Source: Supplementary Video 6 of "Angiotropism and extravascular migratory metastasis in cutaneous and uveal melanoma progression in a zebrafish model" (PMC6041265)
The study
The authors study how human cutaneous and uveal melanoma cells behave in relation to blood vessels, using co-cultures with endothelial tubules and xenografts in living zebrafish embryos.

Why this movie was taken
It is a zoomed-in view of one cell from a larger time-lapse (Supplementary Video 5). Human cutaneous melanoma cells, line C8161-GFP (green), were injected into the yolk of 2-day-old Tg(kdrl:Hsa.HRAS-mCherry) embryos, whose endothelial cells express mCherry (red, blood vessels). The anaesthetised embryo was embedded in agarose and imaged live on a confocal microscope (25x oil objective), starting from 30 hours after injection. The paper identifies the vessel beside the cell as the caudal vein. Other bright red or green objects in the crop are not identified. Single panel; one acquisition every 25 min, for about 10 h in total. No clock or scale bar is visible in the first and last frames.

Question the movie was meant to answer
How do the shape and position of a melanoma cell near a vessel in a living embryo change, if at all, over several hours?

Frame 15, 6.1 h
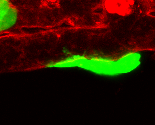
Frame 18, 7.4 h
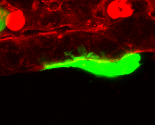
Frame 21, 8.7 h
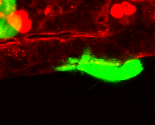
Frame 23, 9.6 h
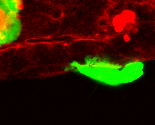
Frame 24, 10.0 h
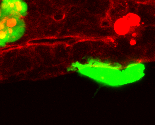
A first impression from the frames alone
A large mCherry body abuts and overlaps a GFP-positive object, which later shows several separate inclusions. Seen: a round mCherry-bright body appears by 7.0-7.4 h, partly overlaps the object with a sharp lens-shaped edge at 8.3-9.1 h, and is not distinct at 9.6 h. The object then contains several rounded double-signal inclusions and has a lobed outline. Inference: uptake and breakup, engulfment of both by a phagocyte, or dying cells mixing fragments. The sharp lens-shaped overlap also fits two bodies stacked in depth, so the later inclusions may be unrelated to the first body.

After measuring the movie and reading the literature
Red bodies gather on a lodged melanoma object
In one embryo, three groups of bright red bodies came to overlap one green melanoma object lodged in the tail vessel bed; the red lumps later seen inside its outline probably came mostly from an earlier body outside the crop, and whether anything was swallowed, and by whom, is untested.

What cannot be tested comes first: there are no z-slices, no phagocyte or death reporter, and frames are 25 min apart. Engulfment and the identity of the red bodies therefore stay open. Everything below concerns one GFP object in one embryo.

The first reader saw a large red body meet a green object at the crop edge and later saw red lumps inside it. The pixels confirm that. Video 5 is the same recording in a wider view and shows a two-lobed GFP object about 14 um across, with three groups of red bodies on it. The left one, outside the crop, keeps an area of 166-282 px while its overlap with the object goes from 4% to 48%, back to 15%, then to 100%. By frame 20 it is several lumps. The large right body arrives at frame 17, reaches 43% overlap, slips to 40%, and is lost in a merged red mass at frame 23. At frame 24 a body of similar area lies outside at upper left and 247 px of lumps remain, close to the 274 px seen before. Most lumps probably came from the left body, and the right body probably passed by. Its track through frame 23 is broken, and growth of the upper group is an alternative.

Is anything inside the object? The evidence is mixed. Both outlines show through the lens, as in a depth projection, and exposed red carries almost no green. But GFP is reduced under 10 of 24 overlaps, including the right-body lens in 2 of 3 frames. That goes against mere stacking and suits indentation or partial enclosure. Once the left lumps are essentially inside, GFP is low in only 1 of 5 frames, which goes against large vacuoles. The outline is rougher in frames 22-24, though frame 9 was as rough.

Repetition is poor. Of two melanoma groups touched by red bodies in this embryo, only one gained lasting lumps, and the one other recording shows no case.

The paper shows the object and red bodies unmarked in Fig 5A and 5D, and the passages read do not discuss them. Fig 4 adds nothing at its magnification. The nearest known work is macrophages in this tissue carrying fluorescent pieces of blood stem cells; macrophages also contact melanoma xenografts. Visiting mCherry-loaded phagocytes are the likeliest account, about 65%, by inference. Uptake by the melanoma object, known in culture, is possible at about 15-18%. The finding is real as a picture, ordinary in its likeliest cause, and of low interest without the original stacks.

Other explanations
1. Pure depth stacking, no physical interaction (25%, part of the best explanation). For: sharp lenses with both outlines; left overlap fell from 0.48 to 0.15 in frames 9-14; little GFP loss in 4 of 5 frames with the left lumps inside. Against: GFP lower in 10 of 24 overlaps; lumps persist.
2. Host phagocytes wrapping, indenting or nibbling the object (40%, the other part). For: three groups converge; GFP reduced at overlapping edges; outline rougher in frames 22-24. Against: no net loss of GFP area (1418 to 1667 px, frames 20-24); no reporter; frame 9 was as rough as the end.
3. The melanoma object takes up host material (18%). For: lumps stay inside its outline; GFP low over the left body at frames 16, 17 and 22 (0.78, 0.72, 0.85); melanoma lines engulf cells in culture. Against: in frames 19, 20, 21 and 24 GFP is 0.90-0.97, where a 25% dimming would have been detected in 84-100% of placements. A projection could still hide a small vacuole.
4. Right body engulfed and broken into the lumps, the first reader's leading possibility (7%). Against: lumps predate its deepest overlap and a similar-sized body is outside at frame 24. For: it is untrackable in frame 23.
5. Dying melanoma and vessel fragments mixing (7%). Untested.
6. Bleed-through or saturation artefact (3%). Bleed-through into green excluded for the right body; saturation hides internal red detail.

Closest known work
Nearest: PMC9524573 (opened, passages). Macrophages in the same zebrafish tail blood-forming tissue contact, groom or engulf blood stem cells and carry fluorescent fragments. Same tissue and overlapping stage; differs in having macrophage reporters and no tumour cells. Left as new: only that 1 lodged melanoma object is overlapped by 3 groups of mCherry-bright bodies in unlabelled-phagocyte fish, with mechanism open.
PMC8836027 (opened, passages): macrophages in close contact with human melanoma cells in zebrafish; reporter line, yolk-sac site and drug treatment.
PMC7895829 (opened, passages): macrophage phagocytic activity against colorectal xenografts.
PMC10453162 (opened, passages): melanoma cells engulf other cells in culture, cell-in-cell forms in biopsies; precedent for rival 3, no live embryo.
PMC4277486 (opened, passages): endothelium covers lodged HeLa cells; sheets, not round mobile bodies.
PMC6695441 (not opened, abstract only): non-professional phagocytosis is widespread.

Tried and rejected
Bleed-through into green: rejected for the right body. My earlier statement that there is no GFP deficit under the red bodies: withdrawn after a stricter test with a positive control (10 of 24 overlaps low; the control detects a 25% dimming in 17-100% of placements depending on the mask, so the two upper-group and right-body tests at frames 21-22 are weak in places; frame 23's central mass could not be tested). Position-matched comparison with frames 1-7 gave 0.73 at frame 17 against 0.81-1.03, and 0.88-1.03 in frames 19-24 against 0.92-1.08: lower in some frames, not conclusive. Right body as source of the lumps: disfavoured by timing, not excluded. Video 7 for depth: object not shown. Red intensity budget: not used, saturated.

